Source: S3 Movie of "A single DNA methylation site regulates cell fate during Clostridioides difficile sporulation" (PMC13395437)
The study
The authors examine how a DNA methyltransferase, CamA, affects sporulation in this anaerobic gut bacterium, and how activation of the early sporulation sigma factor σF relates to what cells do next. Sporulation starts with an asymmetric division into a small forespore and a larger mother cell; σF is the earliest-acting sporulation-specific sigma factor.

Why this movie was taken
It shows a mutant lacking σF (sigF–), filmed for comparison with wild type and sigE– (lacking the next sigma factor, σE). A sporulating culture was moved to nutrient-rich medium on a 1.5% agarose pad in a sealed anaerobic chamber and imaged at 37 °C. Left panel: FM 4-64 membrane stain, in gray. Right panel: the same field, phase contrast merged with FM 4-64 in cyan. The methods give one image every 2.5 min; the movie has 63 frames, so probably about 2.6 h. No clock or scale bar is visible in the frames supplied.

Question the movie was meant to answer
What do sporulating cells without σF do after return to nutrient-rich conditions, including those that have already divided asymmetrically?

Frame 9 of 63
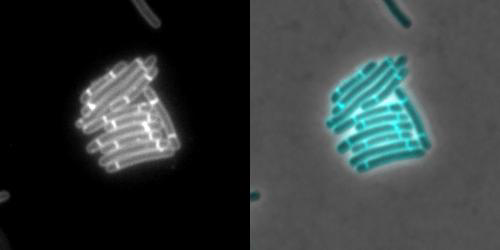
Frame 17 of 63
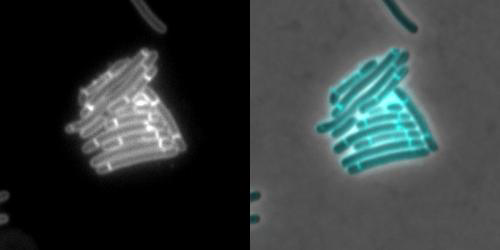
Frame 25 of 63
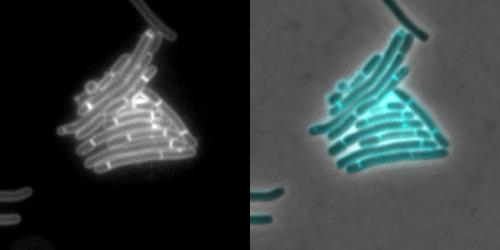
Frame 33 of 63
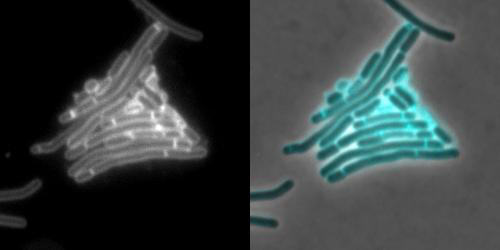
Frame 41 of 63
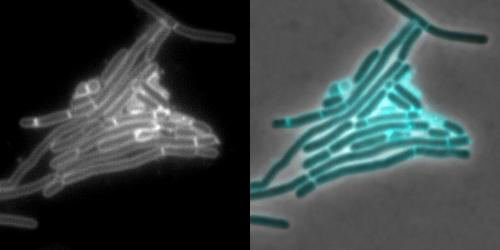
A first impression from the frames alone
Forespore-sized compartments resume growth, become free rods, and at least one appears to divide. The lowest rod's polar compartment is nearly static for about 20 min, lengthens slowly, comes free at about 120 min and reaches about four times its starting length. A lower-stack end compartment grows about fivefold and gains a crossband near its middle at about 130 min. The forespore side of an asymmetric division is thus still able to return to vegetative life without σF. Inference: these compartments received or finished receiving a complete chromosome after septation, since division without one is unlikely.

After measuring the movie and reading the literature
Aborted spore compartments regrow and can divide without σF
In C. difficile lacking the first sporulation switch, most of the small end compartments that could be followed grew again once food returned, three of them measured at four to six times their starting length, and two of those three began to divide.

The cause is untested: these movies carry no DNA label, σF reporter, complementation or translocase block. What can be tested is whether the small compartments regrow, and most that could be followed do.

When C. difficile begins to sporulate it cuts off a small forespore at one end. In wild type, σF activity there commits the cell. Here σF is missing and food has returned.

I measured three polar compartments in this movie, chosen because they could be traced. The one at the end of the lowest rod grows slowly at first, from 11 to 14 px in 50 min, lies free at about 120 min and ends near 50 px. Two in the lower stack grow from about 13 px to about 67 and 79 px, and both gain a crossband near the middle at about 142 and 132 min. So two of three begin to divide. By eye, eight of about ten followed compartments in this movie lengthen clearly and two hardly do.

In the second sigF- movie, three of five polar compartments become rods, two do not, and none clearly divides. In the sigE- mutant, none of five measured compartments regrows as a rod, though one lengthens by 36%. One isolated wild-type sporulating cell stays as it was, by eye. The claim is therefore "many, not all", and the control contrast is one of degree.

That B and C hold a full chromosome is likely, given such growth and septation, but not shown. Earlier images of C. difficile sigF and sigE mutants show DNA strong in the forespores, and two-septum cells (PMC3789829). When the chromosome arrived is open.

The large compartments differ. In four of six two-septum cells the middle part collapses while the ends survive and lengthen; in the other two the middle fails and the ends barely grow. Two of three apparently single-septum mothers grow; the third hardly does. Both chromosomes going to the ends would explain the pattern, but the numbers are small and were read by eye after the fact.

The source paper already says sigF- cells resume growth despite having divided asymmetrically, and S12 Fig arrows in the second replicate sit on the regrowing polar compartments. In the passages read it does not separate the two compartments' fates or report division of the small one. A B. subtilis paper of 2005, which I could not open, probably set the principle. The observation is real and expected in kind; what is left as new is the fate of each compartment.

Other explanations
1. Identity swap: the dividing rod is a neighbour's mother cell, or the crossband belongs to an overlapping rod. Against: frames 48-63 and phase show B and C as single rods, B's band stays when C's pole slides past, and C's own mother is a collapsed remnant. For: B's band and C's pole overlap at frame 59. C does not depend on that frame. About 4%.

2. The septa are merely off-centre vegetative divisions. For: no sporulation marker. Against: bright septa cutting off only 11-13 px, at both poles in some cells, from a sporulating culture; distant vegetative rods in the same fields look different. About 7%; the tracks would stand, their meaning would not.

3. Stretching or swelling of a dead compartment. Against: constant width, phase-dark contents, crossbands in B and C. About 2% for B and C; not excluded for the least lengthened compartments.

4. Focus, drift, bleaching or scaling. Lengths are between each compartment's own ends and phase agrees with membrane; no repeated frames. About 1%.

5. The sigF- and sigE- difference comes from culture age or nutrient access rather than σF. Not testable with one or two movies per strain; neighbouring non-sporulating rods grow in both. About 5%.

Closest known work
Nearest opened: PMC13395437 (source; passages, S12 Fig, Fig 6). Same movie and same conclusion at whole-cell level, with arrows on polar compartments. Left as new: the measured growth of single compartments, crossbands in 2 of 3 of them, and the separate fate of the large compartment.
PMC3789829 (C. difficile, 2013; passages opened): sigF and sigE mutants form abortive disporic cells with DNA strong in the forespore(s) and diffuse in the mother cell, and sigF gives small round cells "probably resulting from detachment of the forespore". Same structures; a 24 h snapshot, with no return to nutrients in the passages read.
Dworkin and Losick 2005, Cell, "Developmental commitment in a bacterium": not retrieved, a lead from memory. As I recall, B. subtilis forespores lacking the σF-dependent SpoIIQ and SpoIIP can grow like rods after nutrient return; if so the principle is known and this is another species.
PMC11695771 (keyword passages only): forespore metabolism; no regrowth result in what was read.

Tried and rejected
Peak refinement missed the outer pole in many crowded frames; hand-placed endpoints are used. Segmentation of the isolated WT cell failed (26 to 62 px jumps) and is not used. P2 in S4 seemed to shorten from 59 to 43 px because my last trace stopped at its bend; phase shows it continuing, and a division there cannot be decided. Phase gray in C's middle compartment changed irregularly (73-103) and does not time its collapse. My first reading of the upper-left round body as a rounded polar end was withdrawn. S6 compartments were not measured. No unbiased rate of regrowth could be had because the crowd hides many compartments. Six further searches beyond the two opened papers did not retrieve the 2005 paper (36 were read for it).

